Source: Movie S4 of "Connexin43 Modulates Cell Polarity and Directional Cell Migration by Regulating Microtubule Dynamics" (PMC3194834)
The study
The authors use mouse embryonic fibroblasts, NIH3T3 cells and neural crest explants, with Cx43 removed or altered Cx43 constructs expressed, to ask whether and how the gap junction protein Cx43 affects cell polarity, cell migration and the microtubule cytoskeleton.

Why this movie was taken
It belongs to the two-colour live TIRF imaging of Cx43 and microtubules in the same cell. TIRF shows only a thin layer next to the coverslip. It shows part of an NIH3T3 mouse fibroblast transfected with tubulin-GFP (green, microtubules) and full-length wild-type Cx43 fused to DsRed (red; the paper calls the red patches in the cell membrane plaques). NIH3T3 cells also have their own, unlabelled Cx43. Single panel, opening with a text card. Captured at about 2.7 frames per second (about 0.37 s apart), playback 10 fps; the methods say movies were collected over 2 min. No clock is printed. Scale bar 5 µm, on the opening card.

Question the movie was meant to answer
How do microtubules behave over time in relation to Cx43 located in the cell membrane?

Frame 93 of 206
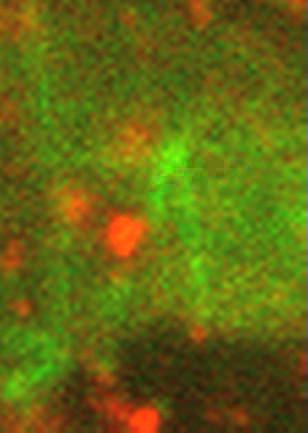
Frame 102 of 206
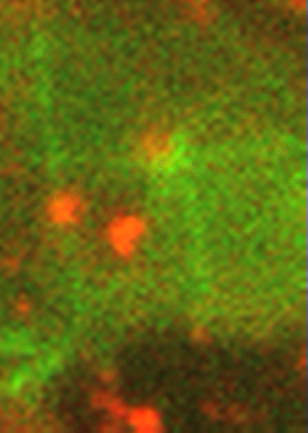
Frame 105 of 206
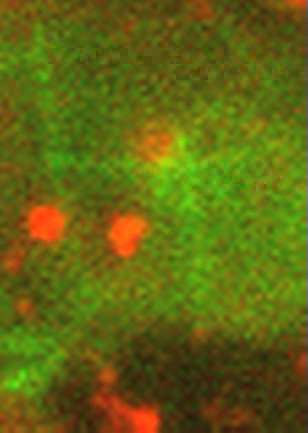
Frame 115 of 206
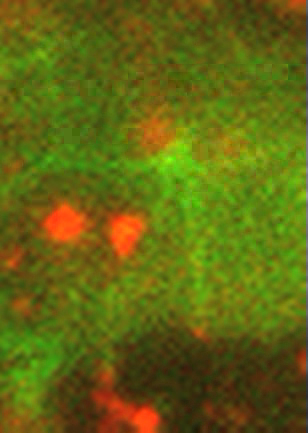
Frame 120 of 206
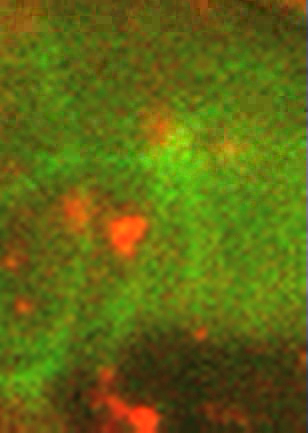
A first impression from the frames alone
Both long microtubules run past the large plaque and end near small, stationary Cx43 puncta at the border. The bypassing microtubule reaches the border close to one persistent small punctum. Much later the line along the plaque's flank reaches the corner close to another (clearest at 191). Both puncta are there from the first cell frame, before either line becomes visible. If microtubule ends select Cx43 sites, these small border puncta fit better than the conspicuous plaque. The border itself may stop microtubules and also collect Cx43, so two cases do not show selection.

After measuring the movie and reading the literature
Microtubules reach edge connexin spots: already Figure 8D
In one cell, two of three microtubules followed to the edge of the tubulin-containing area stopped beside small connexin spots, which the paper already labels as their targets, while the third stopped at the same edge with no red spot there.

The observation is real, but the paper already shows it, and this movie does not prove that microtubule ends choose Cx43. The decisive control, a movie of Cx43 lacking its tubulin-binding region, is not supplied.

In a mouse fibroblast with labelled microtubules and Cx43, frame averages show two long microtubules running past a large plaque and ending at the edge of the tubulin-containing area, each beside a small Cx43 punctum. The first grows at about 22 µm/min and reaches the edge near frames 85-88. Its foot then stays within about 0.2 µm of the border punctum along the edge in every later ten-frame block; a separate trace puts it 0.35 µm off from frame 173. The second is continuous to the corner punctum around frames 175-195 and has no contrast beyond it. Both puncta are there from the first cell frame and move only with the whole field.

The first reader warned that the edge might stop microtubules and also collect Cx43. A third microtubule supports that caution: in frames 41-78 it ends on the same edge, 1.2-1.5 µm from any border punctum, where there is no red spot. So 2 of 3 clearly followed endings lie at puncta. Against random edge positions this gives p=0.135, with p=0.04 at one tight threshold. An automatic occupancy test gives p=0.42, though it misreads the corner. Two fainter endings, one for and one against, were not counted. Tubulin was also at the corner punctum before the long line was continuous. Such small tests cannot exclude capture.

In Movie S3 one microtubule grows toward an edge punctum but fades about 0.9 µm short. The knockout movies show microtubules reaching the edge in one colour only.

Figure 8D comes from this movie. It marks the corner punctum 'a' and the border punctum 'b', with arrows 1-3 for microtubules targeting them; the large plaque is not marked. The reader's alternative is therefore the authors' own reading: their 'plaques' are these small puncta. They support it with counts per cell that fall when the tubulin-binding region is removed (Figure 8E) and with earlier work on preferential growth to Cx43. Figure 7 and Figure S1 do not bear on it.

What is left is one punctum-free ending and the absence of an edge control in the passages read. By eye, the figure's printed times also disagree with 2.7 frames per second. Low interest.

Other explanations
1. Cx43 puncta capture or stabilise ends through the tubulin-binding region (the authors' reading): for, long stay at the border punctum (1 microtubule) and Figure 8E; against, 1 of 3 punctum-free endings and p=0.06-0.42 in most tests, with one threshold at 0.04. About 40%; it can coexist with edge stopping.
2. Microtubules delivered the Cx43 there earlier (Movie S3 shows delivery): both puncta predate the long lines, so delivery by these lines is excluded; earlier ones are not. Possible, untested.
3. Lines continue past the border outside the TIRF layer: contrast stops there, this movie cannot say. About 10-15%.
4. Noise, drift, bleed-through or compression: lines recur in independent averages, drift is common, two left puncta of similar red show almost no green. Under 3%.
5. Some red spots are debris or neighbour-cell Cx43: red objects also lie in the dark zone. Not excluded.

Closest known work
PMC3194834 (opened): same event, puncta and interpretation; left over here are only the one punctum-free ending and the border null. It cites earlier work (its ref 45): microtubules three times more likely to grow to Cx43 plaques and persisting 3.5 times longer. PMC1955433 (tried, not in the open collection): from memory, unverified, the plus-end / adherens-junction delivery paper. PMC4900556 (opened): Cx43 tail binds tubulin; no live endings in the passages read. PMC8869330 (opened): a short Cx43 isoform binds microtubules and regulates trafficking; no end capture at edge puncta in the passages read. PMC12084297 (abstract only): cytoplasmic Cx43-microtubule interaction in glioblastoma cells.

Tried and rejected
Single-frame viewing: too noisy, so averages of 5-30 frames were used. Tip tracing of the bypassing line failed after about frame 143 (line left the search band near its base); later positions come from border kymographs. Automatic border occupancy handles the border punctum well but misreads the corner, where the flank line runs obliquely across the sampling line. Movie S3 tip tracing is noisy beyond row 90 and confounded by a transported punctum. Bleed-through rejected as the cause of green at the corner punctum (12-33 green units versus about 0 at two left puncta of similar red). PubMed searches for plus-end capture at Cx43 gave mostly unrelated papers.

